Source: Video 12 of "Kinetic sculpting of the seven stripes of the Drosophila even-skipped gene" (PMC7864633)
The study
The authors film transcription of eve in single nuclei of living Drosophila melanogaster embryos, to learn how transcriptional bursting under several enhancers varies in time and space.

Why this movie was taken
It is one of 11 individual datasets used for the analysis. The embryo carries one paternal copy of an eve BAC whose coding region is replaced by MS2 stem loops and the yellow gene; there is no other treatment. Red is histone-RFP, marking nuclei. Green is MCP-GFP, which binds the MS2 RNA loops, so a green spot in a nucleus reports nascent reporter transcripts at the transgene locus. Single panel: a section of the embryo surface, imaged along its anterior-posterior axis (which end is anterior is not labelled). Each frame is a maximum projection of a 21-plane confocal stack (63x objective), one every 16.8 s. The printed clock gives minutes in nuclear cycle 14 (nc14), 0.00 to 50.17. The field is about 203 by 51 µm; scale bar 10 µm. Many file frames are repeats.

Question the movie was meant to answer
When and where is the eve reporter transcribed during nuclear cycle 14, nucleus by nucleus, and how does this change over time?

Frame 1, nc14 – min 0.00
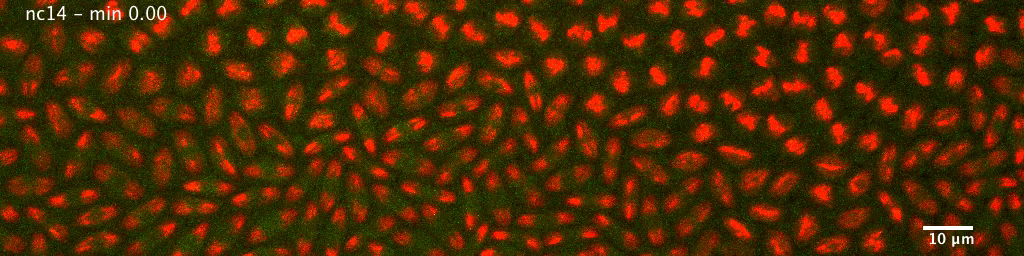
The embryo is a syncytial blastoderm, in which nuclei share one cytoplasm beneath the surface and divide in near-synchrony without cytokinesis. In nc14, the long interphase when membranes enclose these nuclei as cells, eve normally resolves into seven stripes. Maternal and gap transcription factors act on separate enhancers, some driving single stripes and others pairs, while a late element reinforces the pattern. Each nucleus inherits one paternal reporter locus. Polymerases on it make MS2 RNA that gathers MCP-GFP into a spot, so spot brightness reports the number of nascent transcripts at that moment, not accumulated mRNA or Eve protein. The experiment can therefore ask which nuclei fire, when, and in what bursts.

At time zero the embryo is still finishing the thirteenth division. Histone-RFP marks compact, often bean-shaped chromatin, widely spaced in the close-up, probably chromosomes not yet separated. Elsewhere many elongated figures carry chromatin at both ends, as expected of anaphase or telophase daughters. This mixture fits a mitotic wave crossing the field, though its direction cannot be read from one frame. No clear MCP-GFP spots stand out from the diffuse, unbound protein, consistent with the known silencing of transcription on condensed mitotic chromosomes. The eve pattern must therefore be started afresh in the daughters.

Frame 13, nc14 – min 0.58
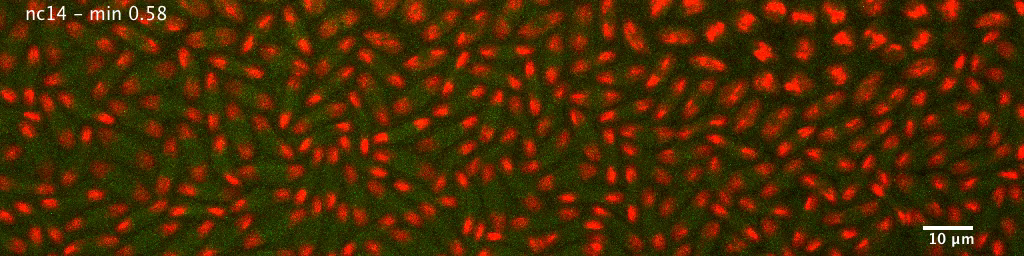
The mitotic wave is sweeping through the shared cytoplasm, and its direction can now be read: it runs obliquely to the anterior-posterior axis, leaving undivided chromosomes clustered near one corner of the field. In the close-up, bars and compact masses of histone-RFP become elongated figures with chromatin at both ends, then separate, smaller daughters, most of them within about 35 s. This confirms that the compact chromatin was awaiting separation. Each nucleus divides locally; the wave is a delay between neighbours rather than nuclei travelling.

In other work, such waves are traced to Cdk1 activity spreading through the syncytium, after which APC/C destroys securin and cyclin B, releasing sister chromatids and permitting mitotic exit. That is probably the trigger here, although neither is labelled.

MCP-GFP haze rises where division is most advanced but forms no convincing spots, so it probably reflects unbound protein redistributing as mitosis ends. Daughters with still-condensed chromatin have yet to restart eve visibly, and neighbours will enter nc14 slightly out of step.

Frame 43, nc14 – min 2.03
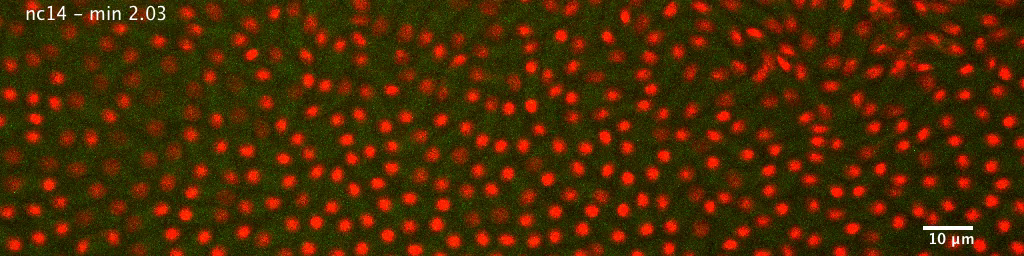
The last nuclei complete division thirteen and the syncytium settles into interphase of nc14. In the late corner, the remaining compact chromosome masses split into parallel or end-to-end pairs by about 1.7 min. Nuclei that divided earlier have already gone from slender rods to small, round bodies, so the wave persists as a gradient of nuclear maturity, with elongated daughters mainly in that corner.

Rounding probably reflects nuclear envelopes closing around the chromatin and starting to import protein as Cdk1 activity falls. The streaked cytoplasm between daughters becomes smoother, consistent with spindle remnants disassembling. Sister pairs are now harder to pick out as spacing evens; in other work, microtubule asters and actin keep neighbouring nuclei apart.

Histone-RFP remains concentrated in small nuclei, suggesting incomplete decondensation. MCP-GFP still forms no convincing spots, so the eve reporter has not visibly restarted: nuclei have exited mitosis before nascent RNA has built up to a detectable level.

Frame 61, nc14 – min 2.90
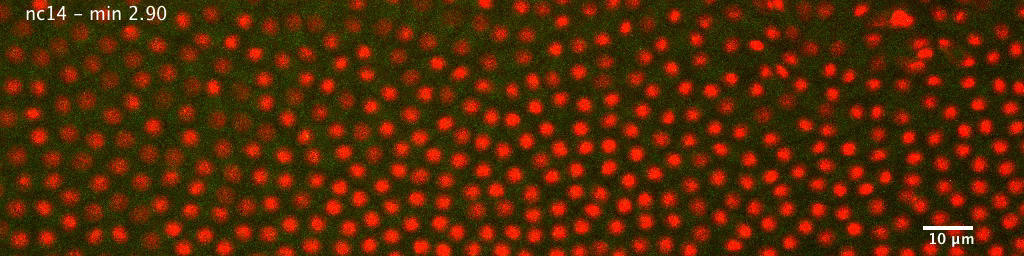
The daughters are spreading into an even cortical array and starting to rebuild interphase nuclei, although eve has not visibly restarted. Histone-RFP bodies become rounder and slightly larger. On the side that divided early, they are broader and dimmer, as expected when decondensing chromatin fills an importing nucleus, although depth could also dim them. The late side still holds small, bright nuclei. Close-up neighbours shift together by about 1–2 µm while spacing evens, suggesting cytoplasmic flow plus local repulsion, probably through asters and cortical actin.

The late corner needs a correction: not every division there finished cleanly. Streaked chromatin near the edge gathers into an irregular mass, bright by 2.9 min, and nearby nuclei remain clumped. Failed separation or collision of daughters is my guess; in other work, such nuclei often sink out of the cortex, which has not happened visibly here.

MCP-GFP still shows no persistent nuclear spots, so nascent reporter RNA remains below detection even in the most mature nuclei.

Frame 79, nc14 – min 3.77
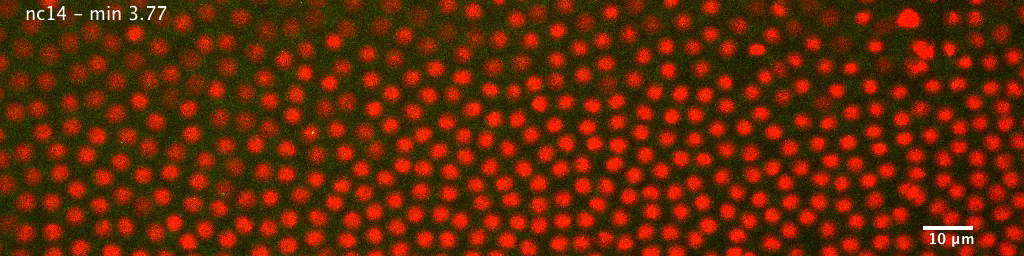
The first visible reporter transcription in nc14 begins while most nuclei are still rebuilding. In one nucleus toward the early-dividing side, a small MCP-GFP spot, faint at 2.90 min, persists from 3.19 min and is clearly brighter by 3.48–3.77 min, moving with its nucleus. Polymerases are probably accumulating on the reporter as loop-bearing RNA lengthens. Two fainter specks, about 20 and 40 µm nearer the early-dividing end, each last from 3.48 to 3.77 min and may be weak, brief firing; the rest are single flickers. Onset is therefore not synchronous. Earlier mitotic exit could favour these nuclei, but chance or local enhancer input could equally explain so few cases, and no stripe can be inferred.

Close-up histone-RFP bodies become rounder and slightly broader, consistent with continuing import and decondensation, while they move less than before. In the late corner, the irregular chromatin rounds into two compact, bright masses, one still attached to smaller clumps. This favours abnormal, unresolved nuclei over a brief overlap of healthy daughters.

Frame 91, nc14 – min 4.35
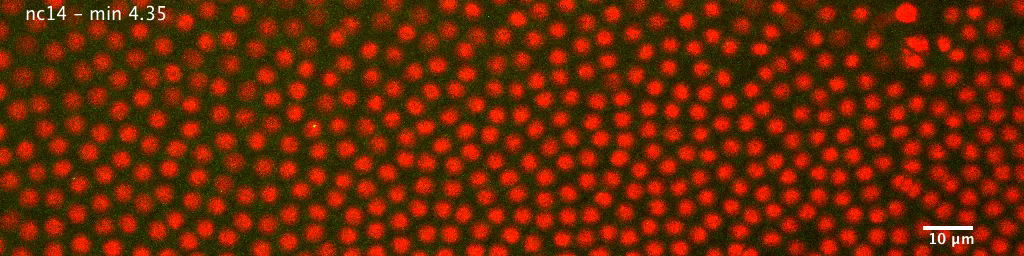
The early nucleus keeps transcribing the reporter, while eve remains almost silent elsewhere. Its MCP-GFP spot persists through 4.35 min, moving with the nucleus without a clear change in brightness. This supports real nascent RNA, now followed for over a minute. It does not prove continuous initiation, because polymerases already loaded keep their RNA loops until they finish the gene, which takes minutes in other work. A speck in a nucleus farther toward the early-dividing side is present at 4.06 and 4.35 min, and one of the faint sites from 3.77 min drops out at 4.06 min and returns weakly at 4.35 min, so these loci hover near the detection limit and no stripe can be read.

In the late corner, histone-RFP bodies grow slightly broader and softer, consistent with continuing import and decondensation. Nuclei there shift together by about 1.3 µm, mostly keeping their arrangement, which suggests flow of the shared cortex rather than individual migration. The abnormal nuclei ride along, still compact and bright. A clearer gap separates the two main masses, with small fragments beside them, so their chromatin has not recovered a normal interphase form.

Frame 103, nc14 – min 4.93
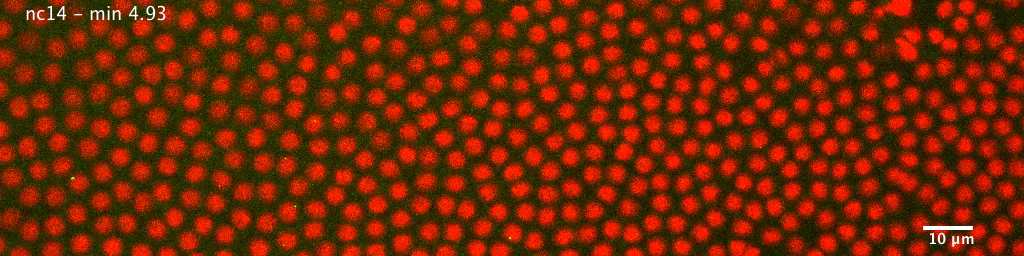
Reporter transcription is spreading to more nuclei, while the first active nucleus weakens. The speck I left uncounted at 4.35 min, in a nucleus nearer the early-dividing end, persists and brightens through 4.93 min, so it was a real early transcription site. Another MCP-GFP spot, about 85 µm farther along the axis, appears at 4.64 min and persists. Several fainter specks at 4.93 min need another time point. These separated starts suggest sporadic local activation rather than one wave or a stripe. The first nucleus's spot fades but remains detectable, so polymerases may be finishing faster than new ones load, though movement in depth could also dim it.

In the late corner, nuclei broaden slightly, consistent with continued import and decondensation. Normal and abnormal nuclei drift together by about 2 µm, supporting flow of the shared cortex. The abnormal pair stays compact and bright; smaller fragments now appear joined to one mass, without restoring a normal nuclear shape.

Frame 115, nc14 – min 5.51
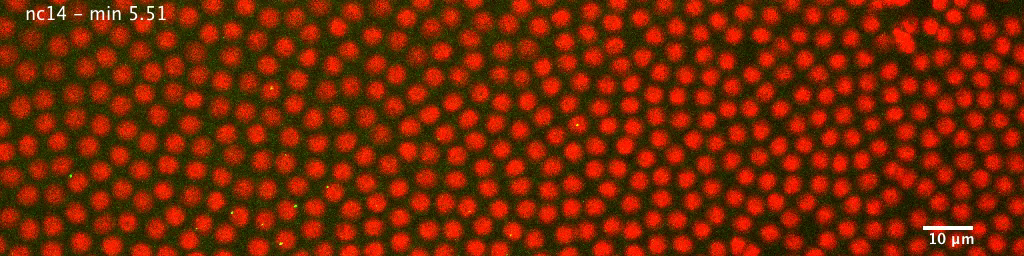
The eve reporter is switching on at more loci, still nucleus by nucleus but now concentrated in one part of the axis. Four persistent MCP-GFP spots lie within about 20 µm on the early-dividing side. Two were already active, one strengthens from a faint trace and one becomes clear only at 5.51 min. Another nucleus in the same axial range, but well away from them, also brightens. Farther along, a spot appearing at 5.22 min strengthens, while the one first seen at 4.64 min weakens, so individual loci rise and fall out of step. That is expected if promoters fire stochastically.

This grouping could be an early enhancer domain or simply reflect nuclei that had longer to recover from mitosis, since most of these loci lie toward the lateral edge that divided first. Silent neighbours are interspersed, so it is not yet a stripe.

In the late corner, no persistent spot appears. Nuclei there and the abnormal chromatin drift together by about 2 µm while the normal nuclei keep widening slightly, so import and decondensation continue as the cortex flows.

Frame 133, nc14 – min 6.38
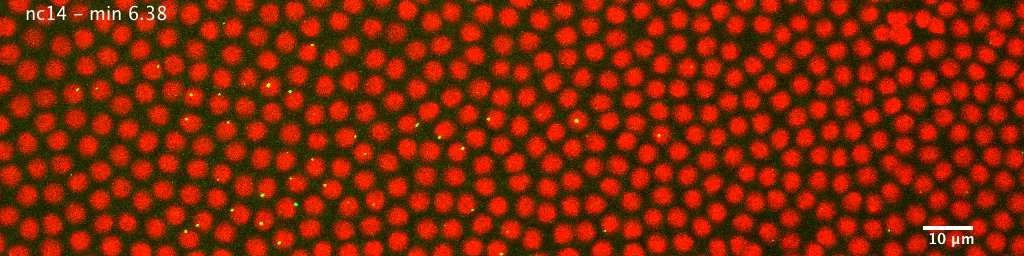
Reporter transcription is shifting from isolated starts to broad activation. The roughly fifteen active loci at 5.51 min become about fifty by 6.38 min, across more than 100 µm of the axis. Many MCP-GFP spots first appear faintly at 5.80 or 6.09 min and then persist or brighten, as expected if polymerases are accumulating on newly active loci. One early spot nearest the early-dividing end fades by more than half instead, so loci remain out of step.

This weakens my idea of a compact early domain: active nuclei now extend past mid-field, while many between them stay silent and the late-dividing side holds only a few mostly faint spots. The broad but graded onset fits nuclei becoming competent as they recover from mitosis, although positional enhancer input could produce the same bias. No stripe is resolved.

In the late corner, the cortex drifts another 2 µm or so but slows by 6.38 min. The abnormal chromatin becomes more lobed, with a neighbouring nucleus now apparently touching it.

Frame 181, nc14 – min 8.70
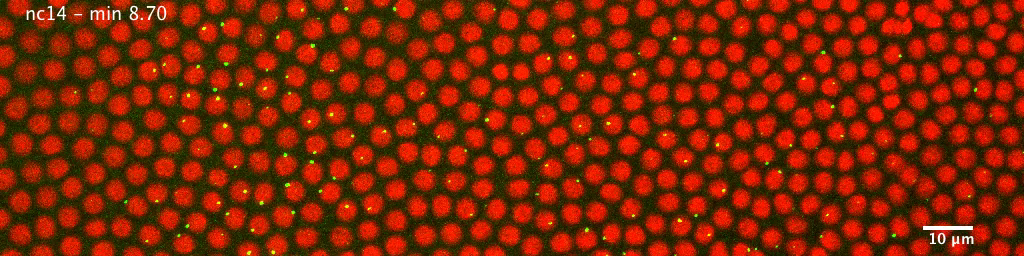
Eve reporter activation now reaches almost the whole field, as loci on the late-dividing side catch up. Active nuclei rise from about fifty to nearly 140. A few are present on that side by 6.4–7 min, and many more after 7.8 min.

Mitotic timing cannot be the main explanation for this axial delay. Nuclei on the late side rounded up only about 0.7 min after those at the other end, yet their firing builds up some two minutes later, and in another embryo of this study, where the division wave ran the opposite way along the axis, firing still did not start at the first-dividing end. Here, nuclei at the extreme early-dividing end, which rounded well before the late side, stay mostly silent, while spots are densest in a broad band about 30–65 µm in from that end. Positional input to the enhancers probably limits activation there, but silent nuclei within the band mean no stripe has resolved.

Established loci fluctuate independently. Of two active neighbours in the close-up, one keeps its spot, weakening briefly at 8.12 min, while the other fades to a trace by 8.70 min, as does a third nearby. Fewer engaged polymerases would explain this, though histone-RFP also dims there, so depth may contribute.

Cortical drift has nearly stopped; the abnormal chromatin remains clumped.

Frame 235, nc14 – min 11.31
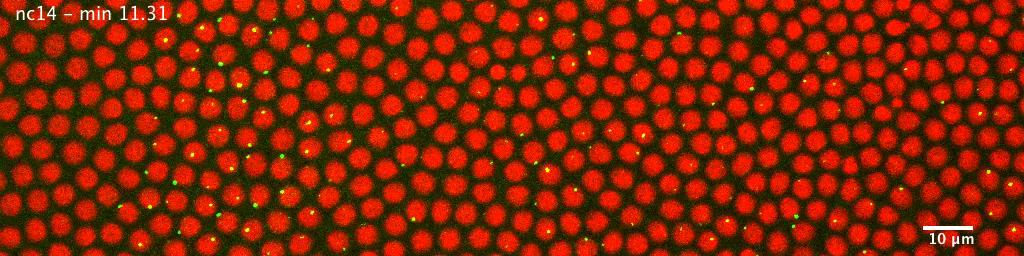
The embryo is beginning to restrict where eve reporter transcription persists. At the extreme early-dividing end, the last few MCP-GFP spots weaken after about 9 min. Only a faint speck remains at 9.57 min, and the close-up nuclei are then silent through 11.31 min. Their histone-RFP becomes brighter and more even as the spots disappear, so sinking out of the imaged depth is now an unlikely explanation. More probably, those promoters stop loading polymerases and the last transcripts are released. Nuclei there had fired briefly, so they were competent; local repressors or missing activators probably prevent renewed firing.

The neighbouring band, about 25–65 µm in from that end, stays active throughout, with individual loci still brightening and fading. Just beyond it, spots thin out, while scattered activity continues farther along. Early broad firing thus seems to be giving way to positional control, but the borders are ragged and no narrow stripe is resolved. In other work, gap repressors carve eve borders; they are not labelled here.

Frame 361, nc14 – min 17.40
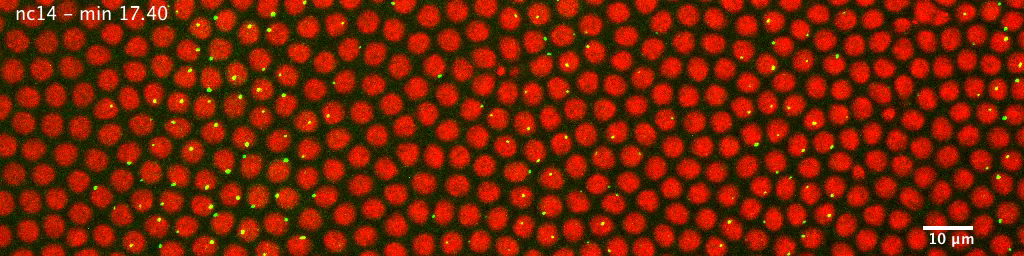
The embryo is resolving eve reporter transcription into stripe-like domains. MCP-GFP spots still fill the band about 20–65 µm from the early-dividing end. Farther along, the scattered activity of 11.31 min gathers by 17.40 min into looser groups near 90–120 and 135–165 µm and at the far edge, with sparser zones between. Separate enhancers reading local activators and gap repressors would produce this, but the borders are ragged and stripe identities cannot be assigned.

Close-up nuclei show how the far domain is refined: one locus farther inside the field falls silent by 15.37 min, while others nearer the edge switch on. One edge locus fades, is silent at 14.5–15.4 min, then returns brightly, as expected of bursting within a permissive region. Sharpening thus involves both silencing and new firing, not just loss of early activity.

Two adjacent undersized mid-field nuclei shrink to specks by 17.40 min. A third, just before the far domain, is a speck by about 13 min and is gone by 17.40 min. All are probably sinking from the cortex, as defective nuclei do in other work.

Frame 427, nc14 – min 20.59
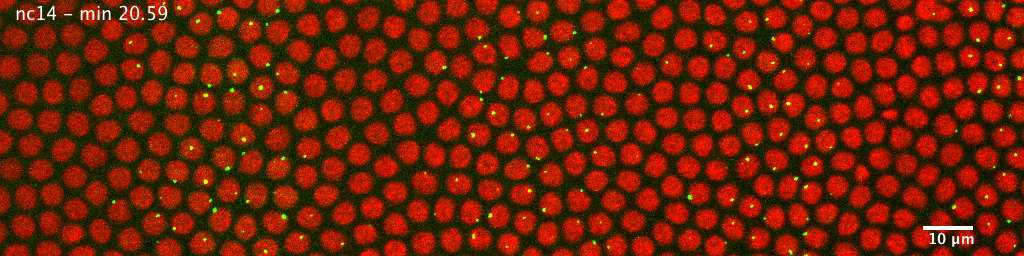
The embryo is sharpening eve transcription by clearing the zones between domains while loci inside them keep firing. Between the broad early-side band and the mid-field group, several MCP-GFP spots present at 17.40 min are gone by 20.59 min, leaving about 60–85 µm nearly silent. Little fires just before the far-edge domain either. Four domains are now distinguishable, though still ragged. Gap repressors probably stop promoters loading polymerases between them. The early band looks sparser, but its dimmer histone-RFP means depth may contribute.

In the close-up of the far edge, one locus falls silent by 18.85 min, two switch on at 17.98 min, and three more appear faintly at about 18.85–19.43 min and persist. Older edge spots weaken but last. That domain is therefore being filled and extended inward by recruiting nuclei, not simply trimmed.

The shrunken mid-field specks vanish by about 18.3 min, leaving a nucleus-free gap, which strengthens the sinking interpretation. Another undersized nucleus near the far domain compacts and brightens, perhaps heading the same way.

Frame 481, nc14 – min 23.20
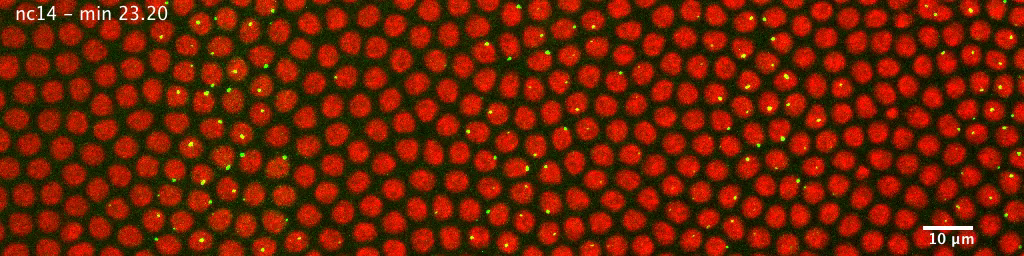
The embryo is silencing nuclei at the outer border of the early-side eve domain while recruiting others farther along. Two neighbouring loci at that border, about 27 µm from the early-dividing end, shut off in turn. One MCP-GFP spot weakens by 21.46 min and is gone by 22.33 min; the other stays bright until 21.75 min, then fades to a trace by 23.20 min. Their histone-RFP stays steady, so sinking is unlikely. More probably the promoters stopped loading polymerases and those already engaged ran off. Local gap repression could cause this, but so could a pause between bursts. Nuclei nearer that end stay silent, and most activity in the band now lies about 30–57 µm in.

The mid-field domain also looks tighter, with fewer spots along its flanks. The domain beyond it does the opposite: from about 21 min, several previously silent nuclei on its flank facing the early-dividing end begin firing, mostly weakly, extending it about 5 µm that way. The far-edge group also gains active nuclei. Margins are thus being lost in some domains and gained in others over the same minutes, as separate enhancers would allow.

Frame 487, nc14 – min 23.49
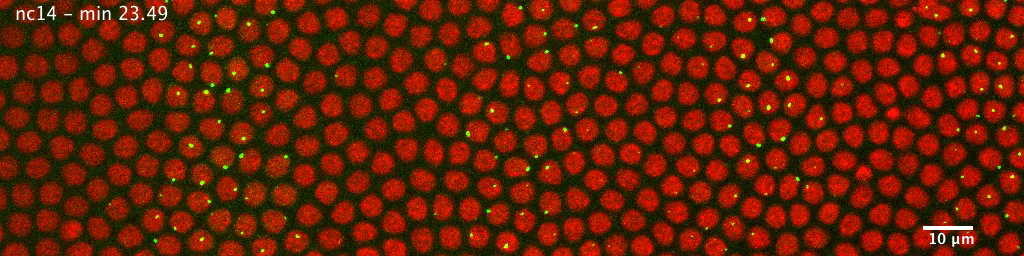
The eve pattern holds over this single 17-second step. The same broad early-side, mid-field, next and far-edge domains keep firing, and the zones between them stay mostly silent. That is expected: in other work, a polymerase takes minutes to finish such a reporter, so most nascent RNA present at 23.20 min should still be attached, and even an abrupt promoter shut-off would barely show yet.

In the close-up at the inner flank of the far-edge domain, most active loci keep their MCP-GFP spots. One weak spot looks brighter and another fades to a trace, but neither change can be called a burst starting or ending without later time points. One locus shows a double spot that becomes single; replicated sister copies briefly resolving is possible, but so is movement while the stack was scanned.

The undersized nuclei nearby remain compact and bright, with no visible sinking.

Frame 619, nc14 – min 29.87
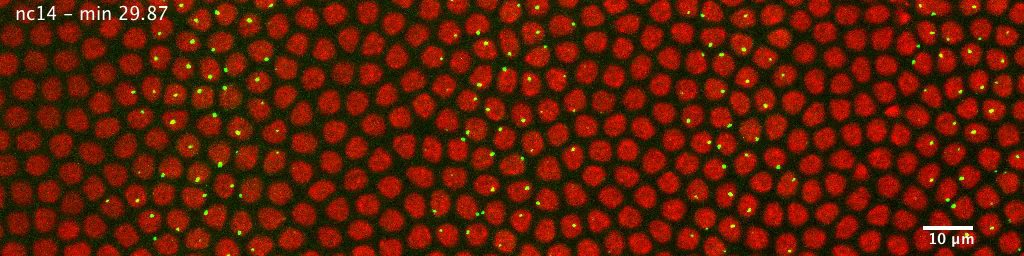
The embryo is redrawing its eve domains by switching on nuclei along one flank and silencing others along the opposite flank. At the mid-field domain's border nearer the early-dividing end, one close-up locus fires by 24.36 min, a neighbour appears faintly at 25.52 min and strengthens, and another is clear from 28.71 min. A weak locus farther out is lost by 25.52 min, then reappears at 28.71 min, consistent with separate bursts. Most other active loci persist.

MCP-GFP spots also re-enter the early-side domain's outer border, about 20–30 µm in, while its inner flank thins, so the loss there at 23 min was a pause for the border rather than its final position. The next and far-edge domains shift the same way by about 4 µm. Nuclei barely move, by less than 1 µm, so the active zones shift across them toward the early-dividing end.

In other work, gap-gene domains such as Krüppel's shift anteriorly during nc14 (PMC10948998). If that is happening here, the early-dividing end is probably anterior, with relieved repression at one flank and new repression at the other.

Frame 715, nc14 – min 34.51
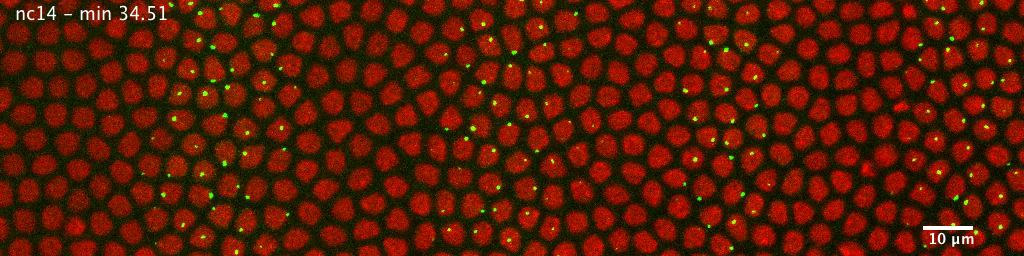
The embryo is still moving the far-edge eve domain toward the early-dividing end by recruiting nuclei along its inner flank. In the close-up, one locus there strengthens by 31.32 min, a second becomes clear from 32.19 min, and a third, silent until a trace at 33.64 min, fires by 34.51 min. Each MCP-GFP spot appears within a nucleus already in place, so this reflects changing regulation, probably fading repression, rather than active nuclei migrating inward.

Deeper in the domain, one bright locus weakens by 31.32 min and is a trace from 32.19 min, while its neighbour starts firing at 30.45 min and stays on. Promoters sharing similar inputs can thus do opposite things; a burst ending as polymerases run off would explain the fade.

The early-side domain does not follow the shift: spots regained about 20–30 µm in are mostly lost again, while its inner flank persists. A uniform shift of all domains was therefore too simple. The intervening zones remain nearly silent.

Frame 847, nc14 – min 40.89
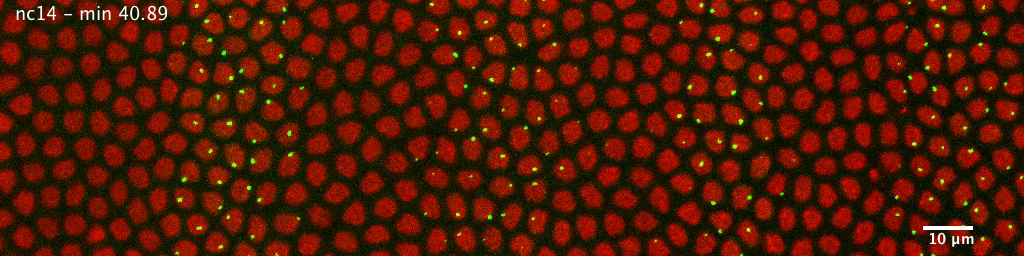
The embryo is still recruiting nuclei into its eve domains while the cortex that carries them begins to move. In the close-up near the early-dividing end, neighbouring nuclei travel together about 3–4 µm toward mid-field, slowly at first and faster after about 37.7 min, and new nuclei enter from the field edge. None fires, so repression or a lack of activation there still holds. The early-side MCP-GFP spots move inward by about 2–3 µm, as do the nuclei beneath them, so that domain is mostly riding with its nuclei rather than being redrawn.

At the far side, nuclei move only about 1 µm, implying mild compression along the axis. Late cellularization or approaching gastrulation movements could drive this, but neither membranes nor myosin is labelled.

Regulation also changes. On the mid-field domain's flank nearer the early-dividing end, silent loci begin firing from about 36 min, and several are bright by 38 min. The far-edge domain gains a further inner row over the same minutes, moving its border about 4–5 µm toward the early-dividing end. Both run opposite to the tissue drift, so movement cannot explain them; relieved local repression probably can. The zones between domains stay nearly silent, and the compact undersized nuclei just before the far domain shrink further.

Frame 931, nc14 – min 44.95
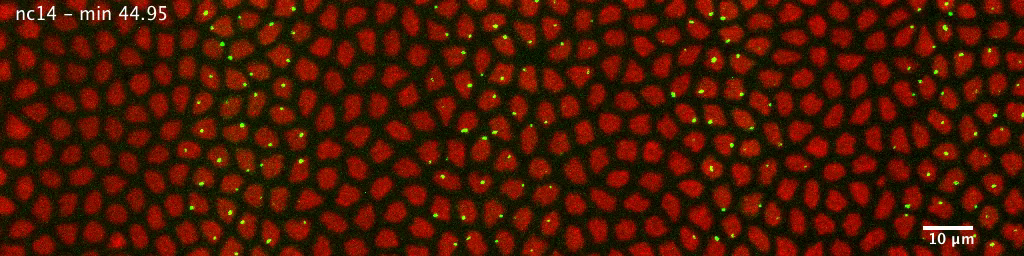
The embryo's cortex is now deforming as well as drifting, while the four eve domains persist. Near the early-dividing end, silent nuclei move together a further 3 µm or so toward mid-field, shifting slightly across the axis and mostly keeping their neighbours. Nuclei that were nearly round become more angular, and many in the zone before the far-edge domain are now elongated and tilted. This fits crowding or shear of newly formed cells, probably at the approach of gastrulation, and strengthens my earlier compression reading; membranes would be needed to show whether cells exchange neighbours.

The early-side domain's outer border moves inward by 2–3 µm, again mostly riding with its nuclei. The domain beyond mid-field and the far-edge group become somewhat sparser, the early-side domain less so, and mid-field hardly at all. A modest loss of polymerase loading or pauses between bursts could explain this, as could depth changes in a moving tissue. The weak loci on mid-field's outer flank have not developed into a clear new row, so that recruitment has slowed. The intervening zones remain nearly silent, so regulation holds the pattern as the tissue moves.

A compact, shrunken nucleus just before the far domain, reduced to a sliver by 40.89 min, disappears by about 42.6 min, and a second nearby dwindles to a fragment. Surface loss of abnormal nuclei thus continues even at this late stage.

